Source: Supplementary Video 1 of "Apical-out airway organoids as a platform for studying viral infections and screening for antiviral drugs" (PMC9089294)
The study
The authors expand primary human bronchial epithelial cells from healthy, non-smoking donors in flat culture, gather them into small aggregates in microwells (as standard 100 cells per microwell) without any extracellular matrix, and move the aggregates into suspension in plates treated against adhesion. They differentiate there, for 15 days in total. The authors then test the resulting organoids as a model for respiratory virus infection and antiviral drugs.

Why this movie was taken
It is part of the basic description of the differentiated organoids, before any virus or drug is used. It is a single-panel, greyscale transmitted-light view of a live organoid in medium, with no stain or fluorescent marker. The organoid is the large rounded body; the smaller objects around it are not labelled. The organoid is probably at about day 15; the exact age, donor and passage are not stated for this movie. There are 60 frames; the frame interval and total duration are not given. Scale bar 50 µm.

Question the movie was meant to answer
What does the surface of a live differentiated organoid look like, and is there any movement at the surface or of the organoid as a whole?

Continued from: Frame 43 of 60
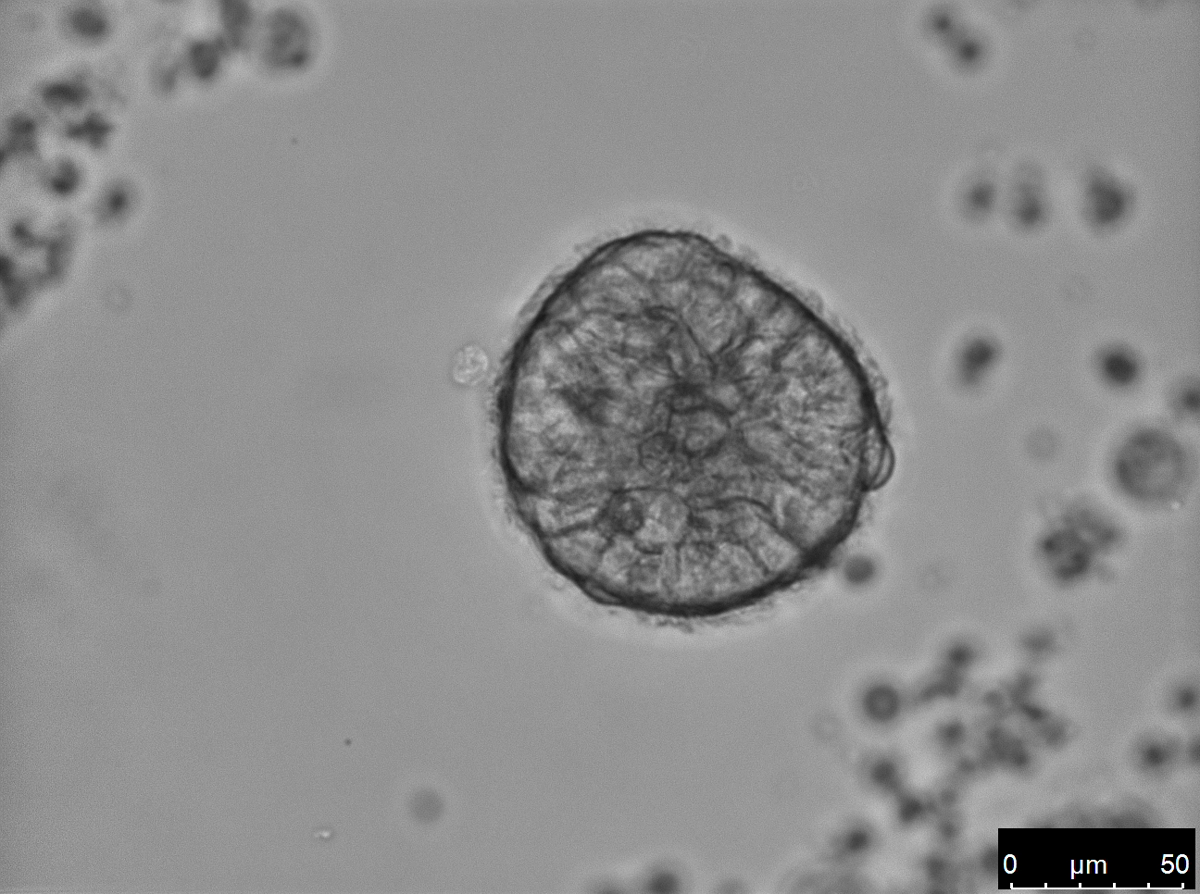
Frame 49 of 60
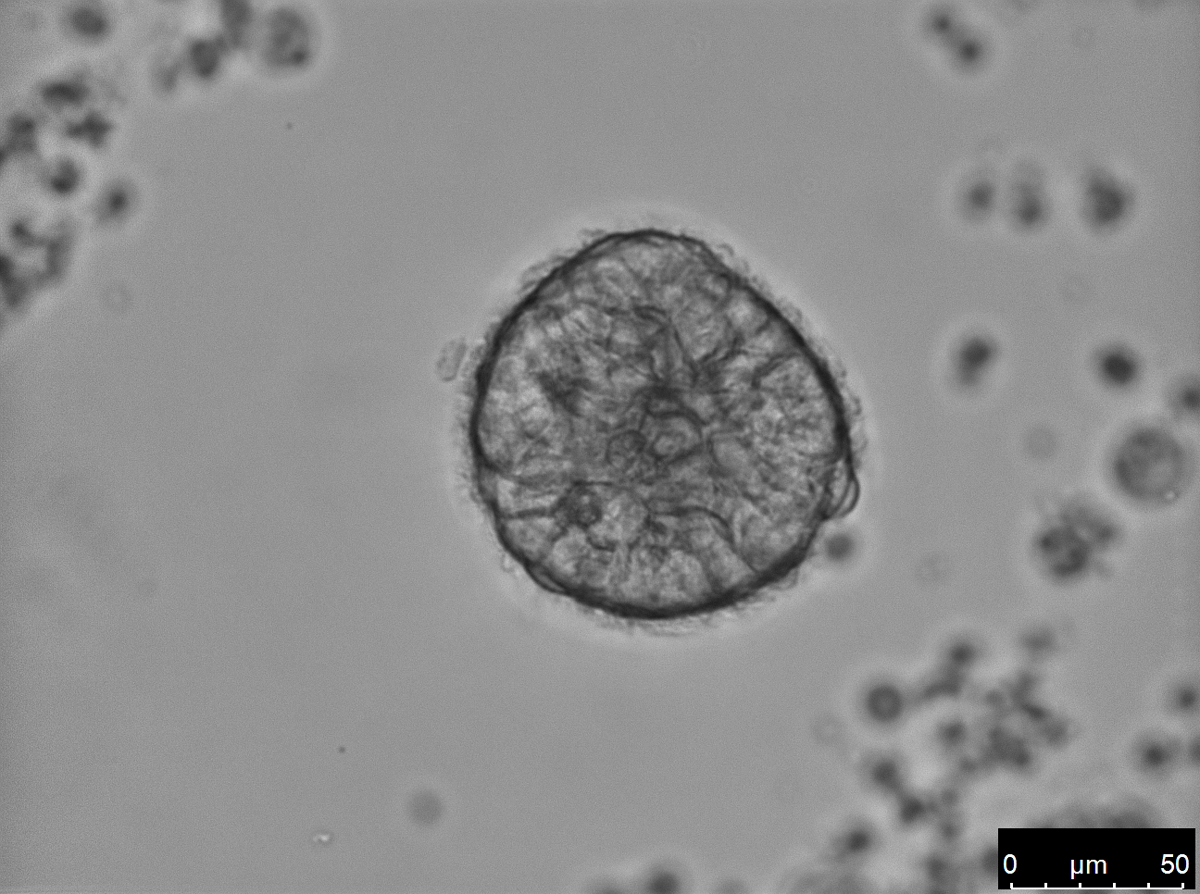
The ciliated epithelium keeps swimming without slowing: the organoid travels about 9 µm in six frames and turns about 9° clockwise, the bleb and dark inner cell going round together.

The rounded body past the bleb, nearly stationary before, now moves steadily about 8–9 µm. It follows the retreating organoid but travels back toward the bleb while the surface turns the other way, roughly halving that separation. This confirms it is unattached. Flow against the rotation, as suggested at frame 27, probably carries it, with cilia as the likely driver; wake inflow could contribute, and its defocus means it may lie at another height.

The leading loose body advances about 5 µm, fades, then reappears narrow and elongated only about 4 µm from the rim. It is probably a flattened cell or mucus flake tumbling edge-on, rather than the round object described at frame 43. Shear near the cilia, or direct cilium contact, could turn it, though focus changes could add to the effect. The distant specks ahead keep spreading, by 3–4 µm.

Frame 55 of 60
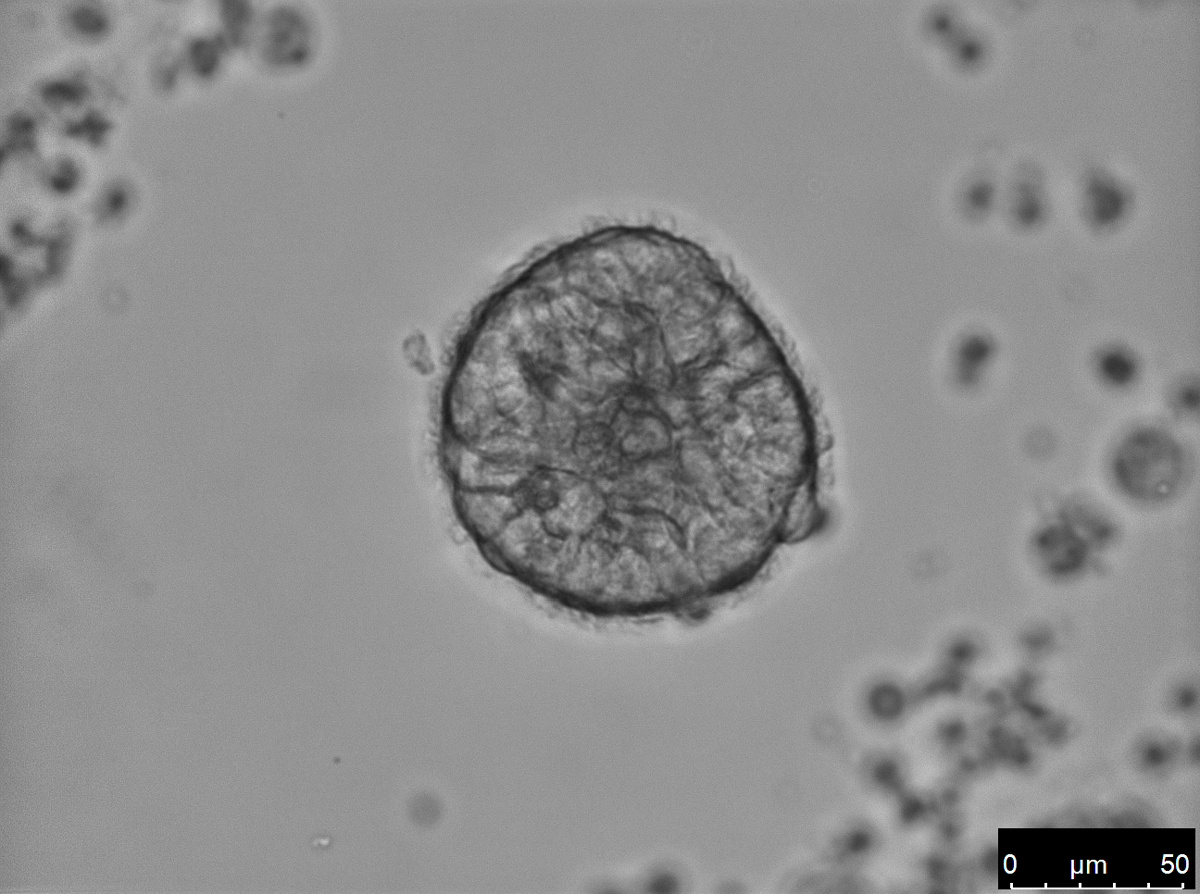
The ciliated epithelium keeps swimming, about 9 µm and 9° clockwise over six frames, and now seems to push the leading loose body away. For three frames the organoid gains on this body, until the gap is only about 2–3 µm, well within cilium length. The body then runs ahead at roughly 2.4 µm per frame, over one and a half times the organoid's speed, and the gap reopens to about 4 µm. Fluid simply displaced by the ball should not outrun it for long, so direct cilium strikes or strong near-surface flow are likely. The body turns narrow, then broad again, which supports a tumbling flake.

Past the bleb, the other loose body moves about 9 µm against the rotation and overlaps the outer side of the bleb; contact or attachment is unproven because it is defocused. A blurred lump also emerges on the trailing lower rim. It stays nearly fixed in the medium while the epithelium turns past it, so it is probably loose debris and not part of the surface. The distant specks keep diverging, so the wider flow persists.

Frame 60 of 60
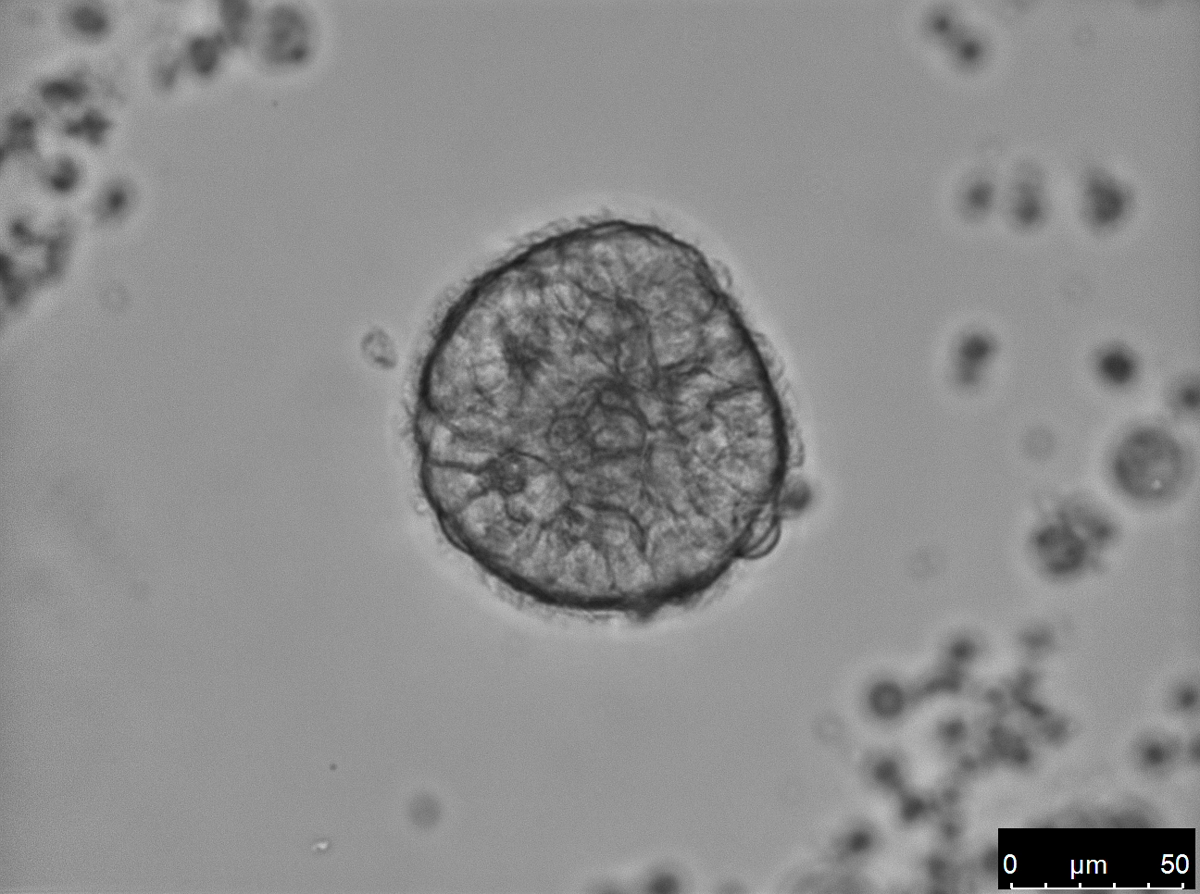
The ciliated epithelium keeps driving the organoid to the last frame: it travels another 7–8 µm and turns about 8° clockwise, with the bleb and dark inner cell turning together. The blurred lump on the trailing rim does not turn with them. It stays nearly still as the surface slides past and is lost after about two frames, so it was probably loose debris. A separate small lump appears farther along the rim in the last two frames, too briefly to say whether it is attached.

The loose body overlapping the bleb now clears it and has slipped farther against the rotation, so it was passing by, not attached. The leading flake still outruns the organoid at about 2–2.5 µm per frame, and the gap reaches about 7 µm, the limit of cilium reach. Since viscosity prevents coasting, this favours near-surface flow over the direct strikes suggested at frame 55. The distant specks keep diverging.

Overall, the organoid has swum roughly 80–90 µm through about a quarter turn, strong evidence for apical-out, working cilia with a stable net beat direction. Beat frequency, true speed and the coordination between cells remain unresolved.

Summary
The organoid is a ball of human bronchial epithelium that behaves as if its apical, airway-facing surface points outward. A fringe a few micrometres long covers much of the rim (frame 1). In airway tissue, dynein-driven multiciliated cells form such a layer and move mucus. Here, with no fixed base, the same work would move the ball through the medium.

From frame 1 to 60 the organoid follows a curved path of about 86 µm, ending about 76 µm from its start, and turns about 87° clockwise. Speed stays near 1.3–1.9 µm per frame. The bleb and inner cells turn together and the same cells stay in the optical section throughout, so the ball spins about a nearly upright axis without a sustained roll.

Nearby fluid also moves. Loose bodies shift in opposing directions (frames 15–27), and distant specks ahead spread apart (frames 32–60). A loose body lying above or below the organoid drifts out past its edge (frames 33–38), then travels back toward and past the bleb, against the rotation (frames 43–60). A flake ahead of the organoid is nearly caught by frame 52, then outruns it.

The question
The movie answers this partly. It clearly shows whole-organoid movement: steady translation and rotation across frames 1–60, while distant cell clusters shift only a few micrometres. The surface is a smooth, continuous epithelial edge with an uneven hair-like fringe and one persistent clear dome, best seen in frames 1, 32, 49 and 60. The fringe itself moves: once the body's own motion is removed, it keeps changing from frame to frame around nearly the whole rim, several times more than the medium beside it and least over the dome. The fringe pattern tends to reverse between successive frames, as under-sampled beating would. However, individual ciliary strokes, true beat frequency and coordination cannot be read. Without a ciliary marker or frame interval, cilia as the motor is an inference, though a strong one, and true speed is unknown. Other work supports it: healthy nasal epithelial spheroids with outward cilia can spin (PMC5364668), and airway-derived spheroids swim by their cilia, some in persistent circles (PMC10811512).

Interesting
The swimming direction turns with the body. Heading rotates roughly 90° between the first and last intervals, close to the body's turn of about 80° over the same span. Thrust is therefore probably fixed in the epithelium, from uneven ciliation or stable beat polarity, and a passing current would not explain this. I am fairly confident. High-speed imaging, followed by staining acetylated tubulin and basal-foot polarity in the same organoid, would test it; blocking dynein should stop it.

Loose material on the bleb-side flank repeatedly slips against the turning surface (frames 1–20, 22–25, 33–43 and 52–57). The round body falls behind the cells by about 120° over the movie, more than the organoid's own 87° turn, so some fluid there probably moves opposite to the rotation. That is what cilia turning the ball by reaction would do. My confidence is moderate, because the bodies are out of focus and only one flank is sampled. Tracer beads tracked in three dimensions would map it.

The clear dome persists for all 60 frames and carries little moving fringe, so it probably bears few or no cilia. It could be a swollen secretory cell, an extruding cell or a stable bleb. I cannot choose between them; a membrane dye, MUC5AC and cleaved caspase-3 staining, and longer imaging would help.

